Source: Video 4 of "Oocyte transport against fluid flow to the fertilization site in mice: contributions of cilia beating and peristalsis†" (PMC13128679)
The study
The author exposes the oviduct of living, anaesthetised, hormone-primed ICR mice (10-11 h after hCG) in a chamber of circulating warm buffer, places a cumulus-oocyte complex (COC) on the fimbria, and asks what fluid flow, oviduct muscle contraction (peristalsis) and ciliary beating each do to it.

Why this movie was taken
It is the test with the muscle inhibited. 20 µM nicardipine was circulated in the chamber to inhibit muscle contraction, for about 10 min before the COC was placed on the fimbria; cilia were not targeted. The COC was fixed in glutaraldehyde and stained with hematoxylin, so it shows as a dark blue spot through the oviduct wall; there is no fluorescence. Single colour view; labels in the opening frame mark the COC, lower ampulla (the fertilization site), isthmus and uterus. The paper follows the COC from a starting position in the upper ampulla. No clock or scale bar is visible in the frames supplied; playback speed is not stated for this file.

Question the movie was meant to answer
How does the COC behave in the upper ampulla when oviduct muscle contraction is inhibited?

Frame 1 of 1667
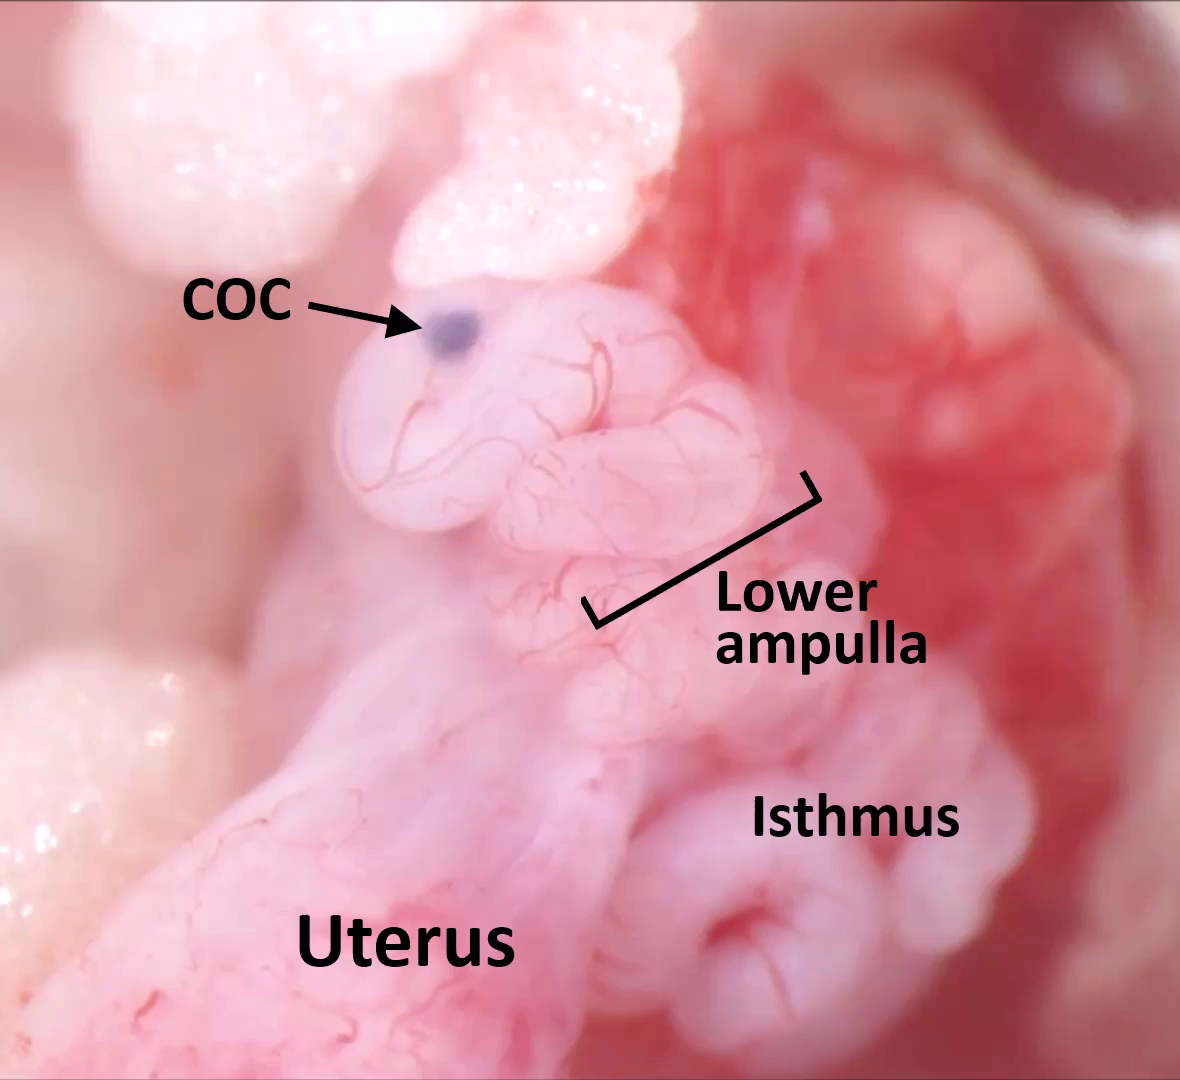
The mouse oviduct is a coiled tube that collects the ovulated cumulus-oocyte complex (COC) at its fimbria and delivers it to the lower ampulla, where fertilization takes place, before the narrower isthmus leads on to the uterus. In the ampulla, a thin smooth-muscle coat surrounds a folded epithelium rich in ciliated cells, so cilia, luminal fluid and waves of muscle contraction could all act on the COC. In other work on mice the cilia beat toward the uterus while bulk fluid runs the other way, toward the ovary, and nicardipine did not slow that flow [PMC7902839]. Bulk flow is therefore more likely to oppose the COC than to carry it. Nicardipine blocks the L-type calcium channels through which smooth muscle admits the calcium it needs to contract. Cilia were not targeted, so this test asks whether they can deliver the COC without peristalsis.

The COC has already passed the fimbria and sits as a single compact, stained mass inside an upper ampullary loop, visible through the translucent wall. The bracket marking the lower ampulla opens toward the adjoining limb of the coil, so the COC still has to round the bends of its own loop to get there. Because it is fixed, it is passive cargo, although fixation may alter how its cumulus matrix grips cilia. Blood-filled vessels branch over the wall, and the ampullary loops look smooth and rounded with no obvious constriction ring. That fits relaxed muscle, but one still frame cannot show that contractions have stopped.

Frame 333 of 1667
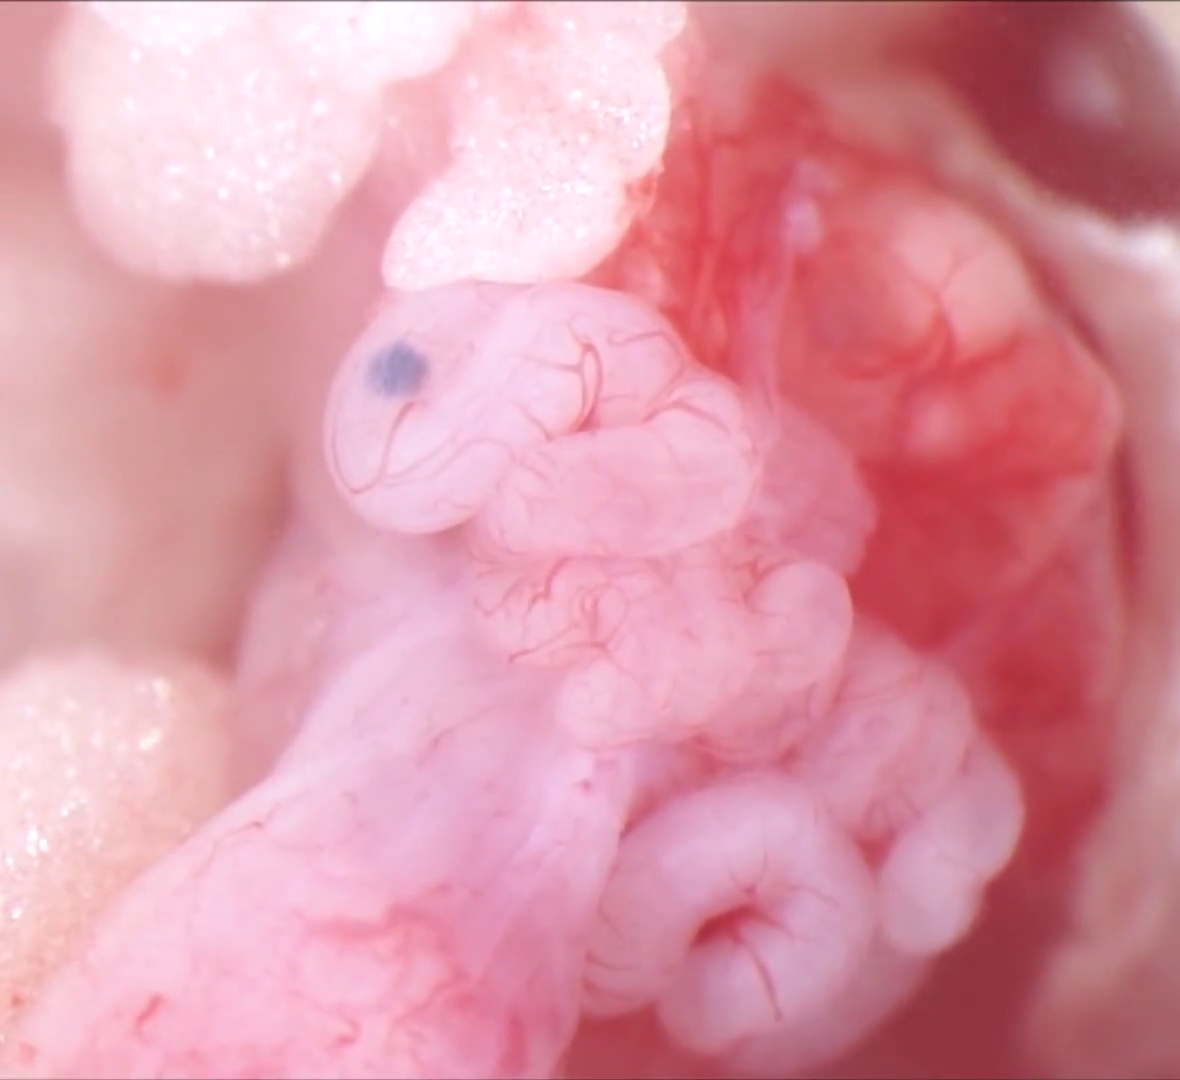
The COC advances through the upper ampulla without any visible squeeze from the wall. Relative to the branching wall vessels, it has moved by about its own diameter into the outer bend of the loop and now lies beside a vessel fork that was clear of it before. The opening image is held still for roughly the first 125 frames, so this gain took only about 200 frames, or half a diameter per 100 frames. It is probably toward the lower ampulla, although the coiling hides part of the route.

The loop keeps its rounded outline and vessel pattern, and no constriction forms behind the COC, which supports effective muscle inhibition. A brief lurch recurs about every 30 frames and carries uterus, fat and oviduct together, so it is most likely the animal breathing rather than peristalsis. The wall returns after each lurch, but the COC settles slightly further along, by roughly a tenth of its diameter, and creeps a little more before the next one. The net movement is slow and builds up over several cycles.

Ciliary traction on the cumulus surface is the likeliest drive, but the beating cannot be resolved here. Each breath may help, for example by shaking the COC free of folds that hold it; cilia-driven currents close to the wall are also possible.

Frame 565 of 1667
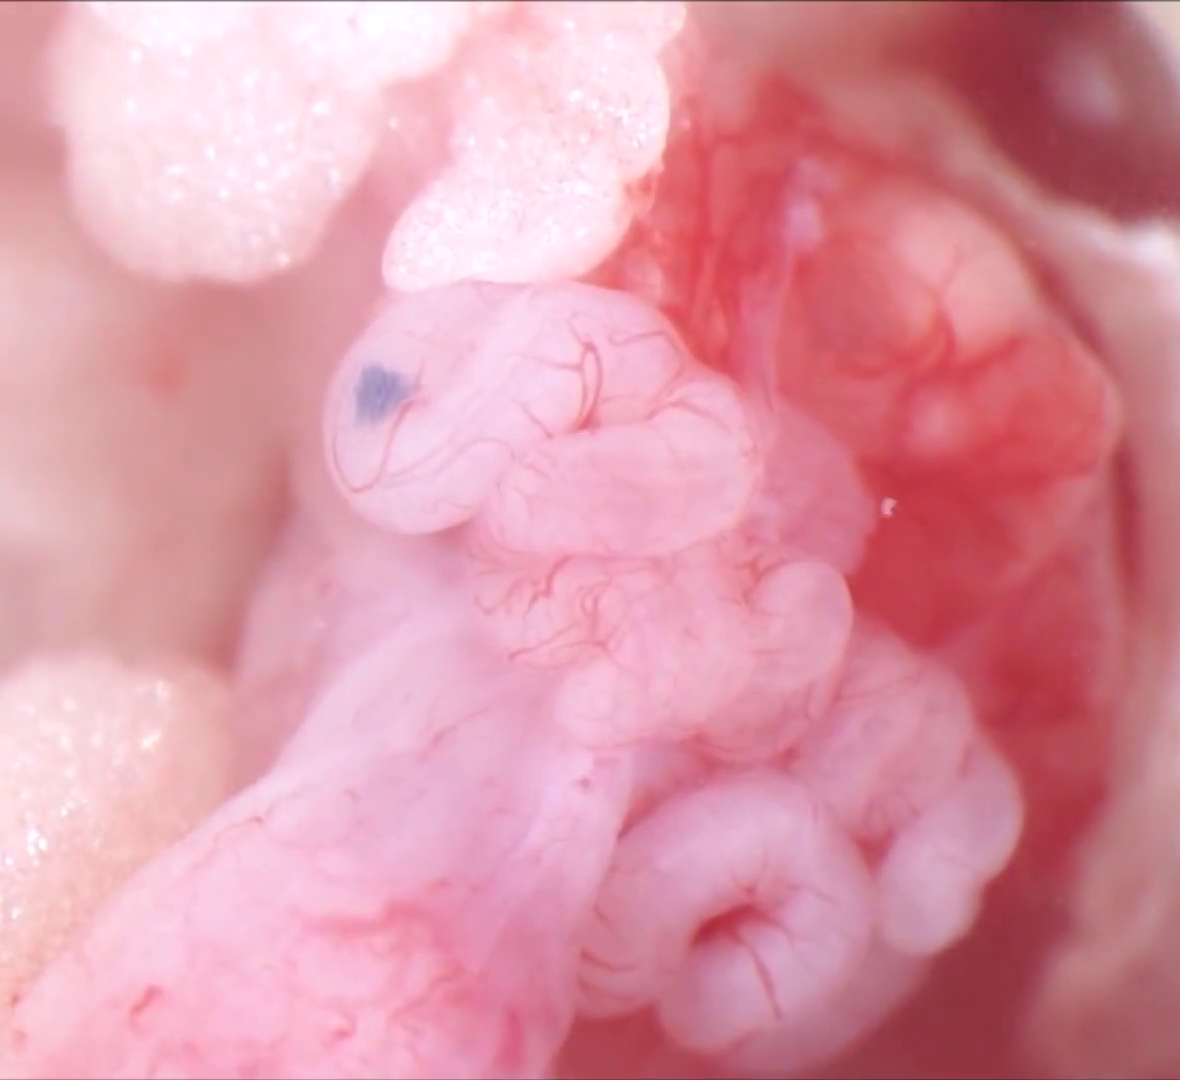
The COC keeps creeping along the ampulla while the muscle stays quiet, but more slowly than before. It has moved about half its own diameter further round the outer bend, past the tip of the small vessel fork and closer to the outer wall. Counting only live frames, the pace has fallen to about half of the earlier one, and it is slowest midway through the interval.

The COC now advances almost entirely in small steps at the breathing lurches. The wall swings back, and the COC is left slightly further on; between lurches it hardly moves. It does not slip back either, so something holds it and gives the steps a direction. Cilia pulling on cargo that is caught among mucosal folds, and briefly loosened by each breath, would explain this, but the frames cannot show it.

The COC's outline has turned from rounded to more angular. A fixed mass should deform little, so it has probably rolled to show another face, or mucosal folds now partly cover it. The ampullary loops and isthmus hold their calibre apart from the shared breathing shift, with no travelling constriction, so slow transport continues without visible peristalsis.

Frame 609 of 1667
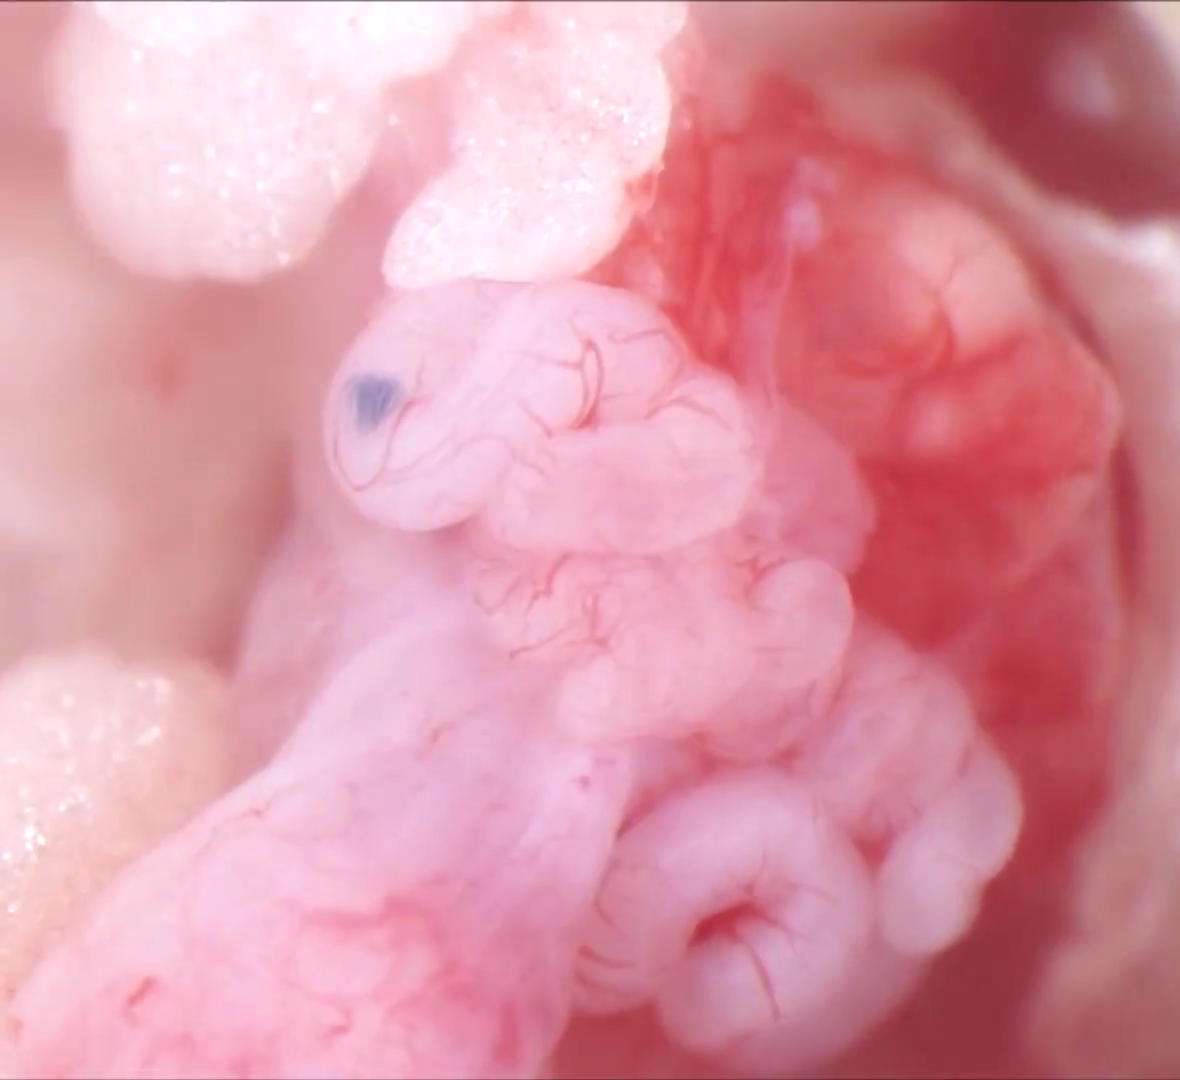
The COC is still being carried slowly round the outer bend of the upper ampulla, with no visible help from the muscle. Measured against the small vessel fork and the loop's edge, it has advanced by about a quarter of its diameter, slightly faster than the earlier creep. Two breathing lurches move the whole reproductive tract together, one early and one near the end. Most of the advance appears across these lurches: the wall returns, but the COC comes to rest a little further on. It gains only slightly in the quiet stretch between them. Breathing therefore probably helps here, perhaps by loosening the COC from folds, while something else, most likely the cilia, sets the direction and stops it slipping back.

The COC now tapers to a wedge, its narrow end pointing along its path, with pale streaks across it. Overlying mucosal folds probably hide parts of it, though rolling could also change its outline.

Neither ampulla nor isthmus narrows locally, so the muscle still appears inhibited.

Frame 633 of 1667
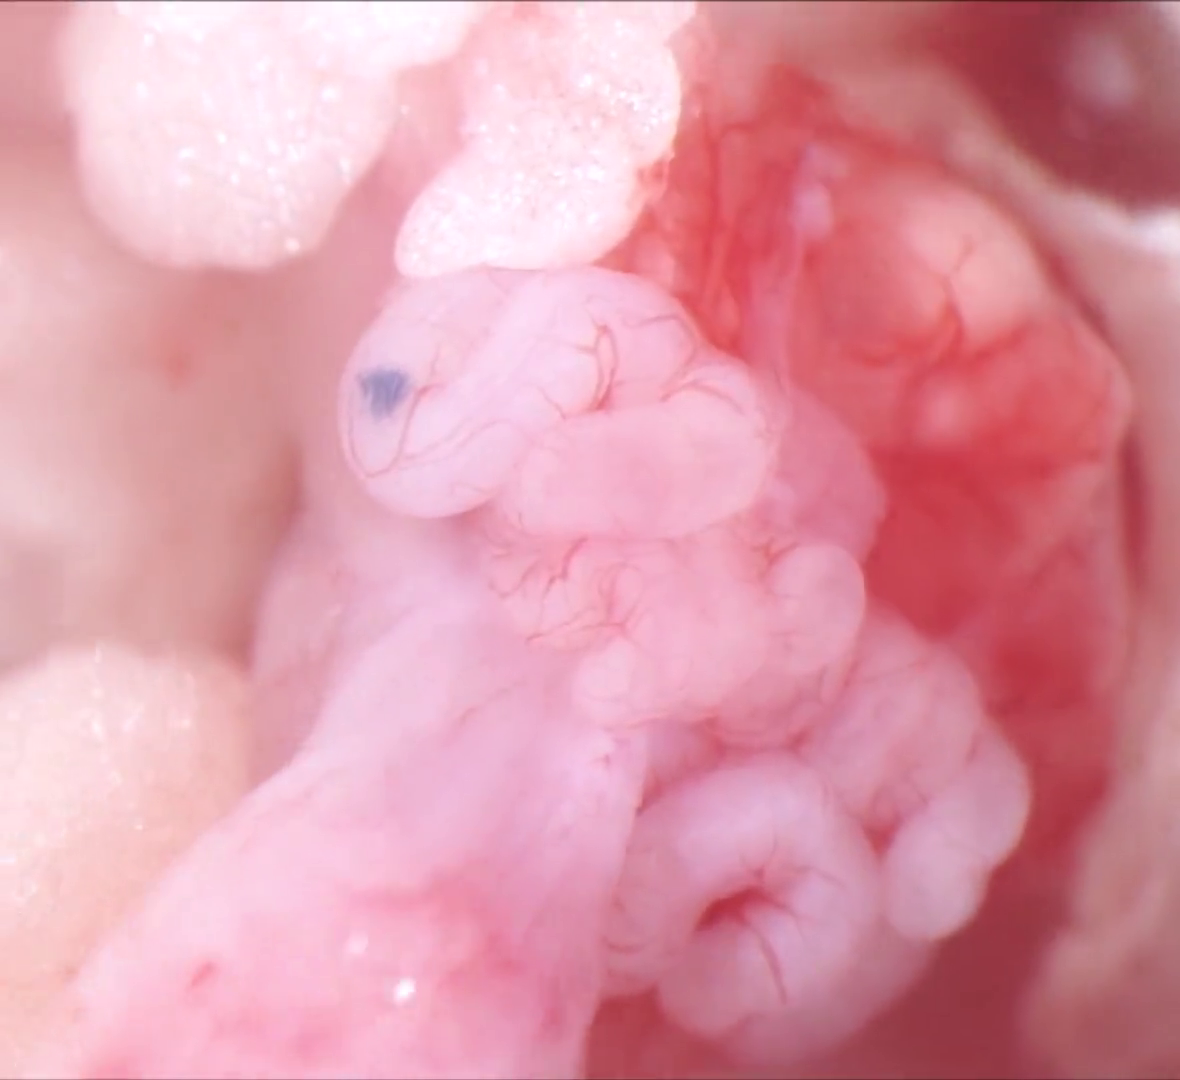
The COC moves only slightly along the ampulla over this short interval. Against the small vessel fork and the loop's outer edge, it shifts by about a tenth of its diameter, near the limit of what can be judged. Allowing for the few frames involved, that is the same slow pace as before rather than a pause. The tract is almost still until the end, when a breathing lurch displaces uterus, fat and oviduct together and the COC rides with its loop. Because the small gain comes largely before that lurch, the COC can creep without being shaken, though much more slowly than a breath at a time would suggest.

The COC's edge now looks more ragged and notched, probably because folds cover parts of it differently as the loop tilts. Neither ampulla nor isthmus shows a local constriction, so the muscle still appears inhibited.

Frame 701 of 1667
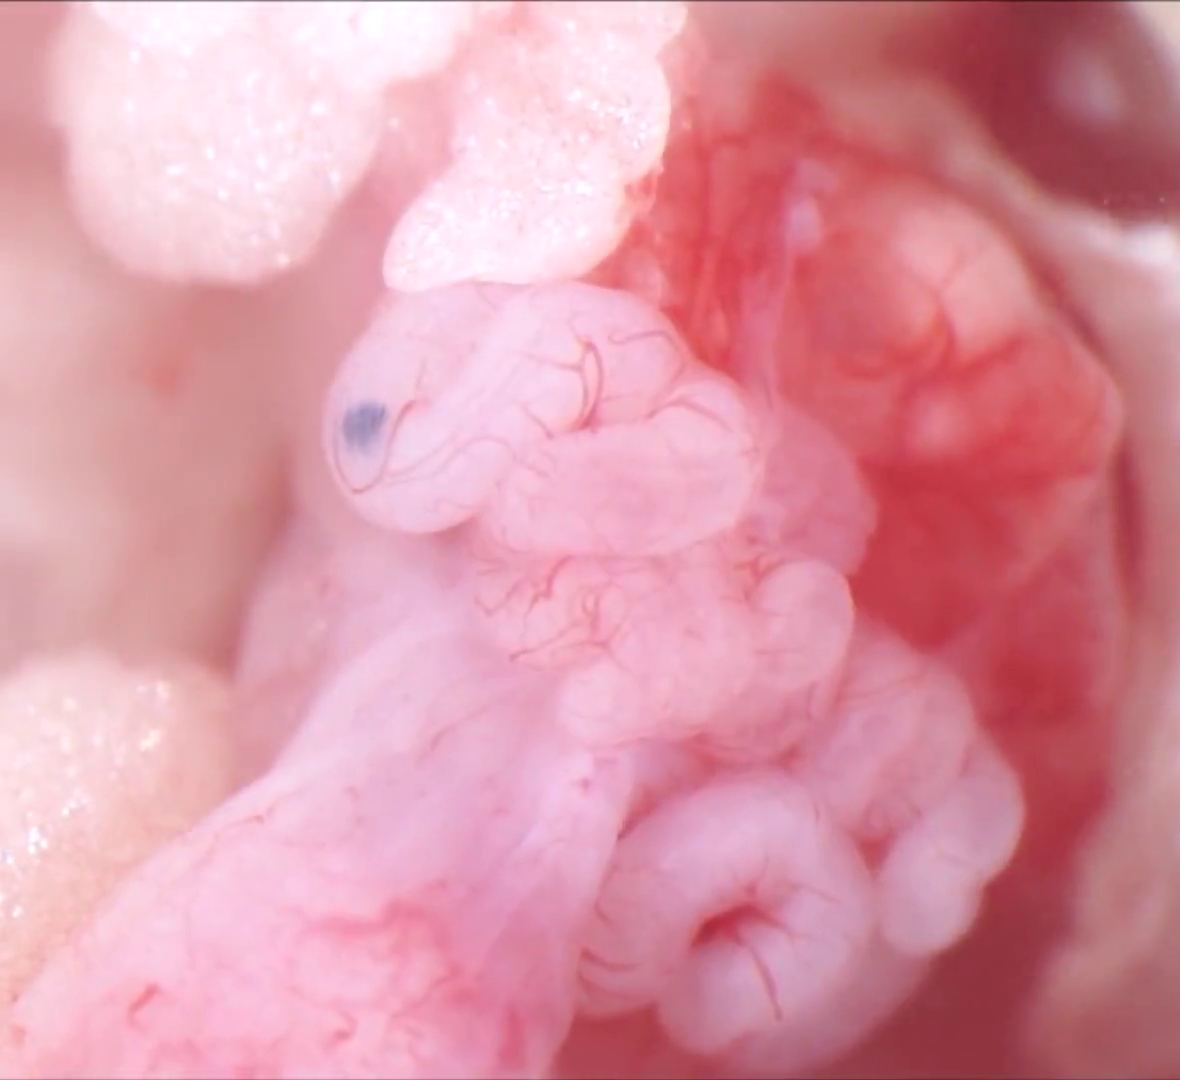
The COC continues round the outer bend of the upper ampulla, now a little faster and again without visible muscle contraction. Allowing for the shift of the whole loop, it has moved nearly half its diameter along the wall, past the small vessel fork and toward the vessel that curves round the end of the bend.

Two breathing lurches throw the tract aside and let it settle. The COC gains ground across the first, then barely moves for a while. After the second it creeps forward steadily while the tract is quiet, and this stretch supplies almost half of the whole advance. A continuous drive is therefore working between breaths, which favours cilia over shaking alone, though breathing may still add small steps.

The COC has changed from a broad, notched wedge to a narrower oval with a paler zone on its leading side. That part probably lies deeper or beneath mucosal folds, although rolling is also possible. No ampullary or isthmic segment constricts, so the nicardipine block appears to hold.

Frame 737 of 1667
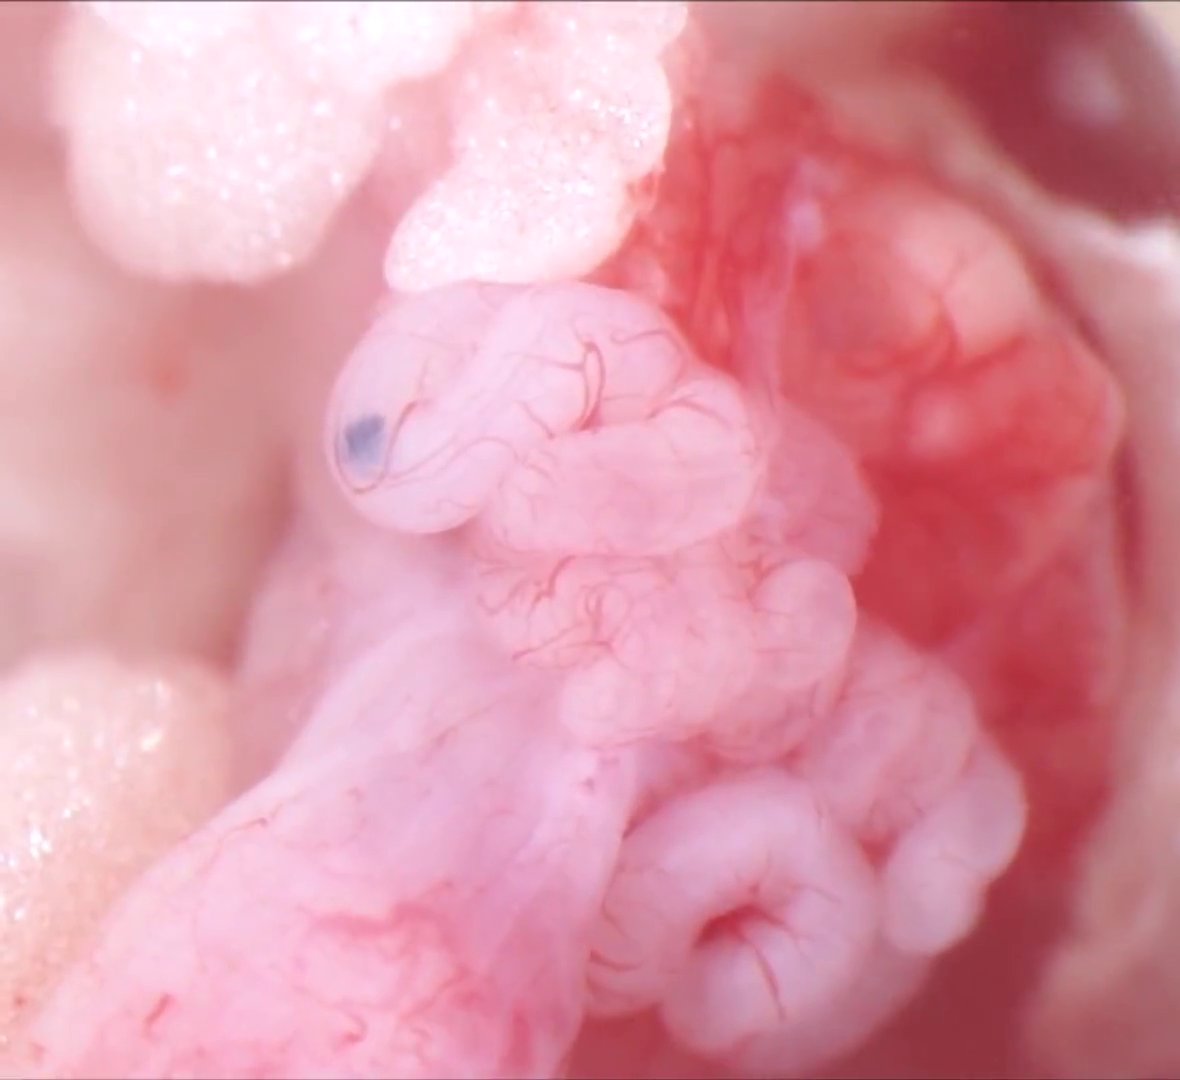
The COC keeps moving round the outer bend of the upper ampulla, a little faster still, while the muscle stays quiet. It has moved about a third of its diameter along the wall, and its leading edge now nearly reaches the vessel curving round the end of the loop. Because the loop and its vessels have settled back almost where they began, this is transport inside the tube rather than displacement of the tube.

One breathing lurch comes early and is over quickly. A little under half of the advance appears across it; the rest builds up in small steps while the tract is nearly still. Both a continuous drive and a contribution from breathing fit this. Cilia probably supply the drive, by gripping the cumulus surface or moving the fluid next to it; the frames cannot tell these apart.

The isthmic coils and ampullary loops keep their calibre, with no constriction behind the COC. Its paler leading part persists, probably still veiled by mucosal folds.

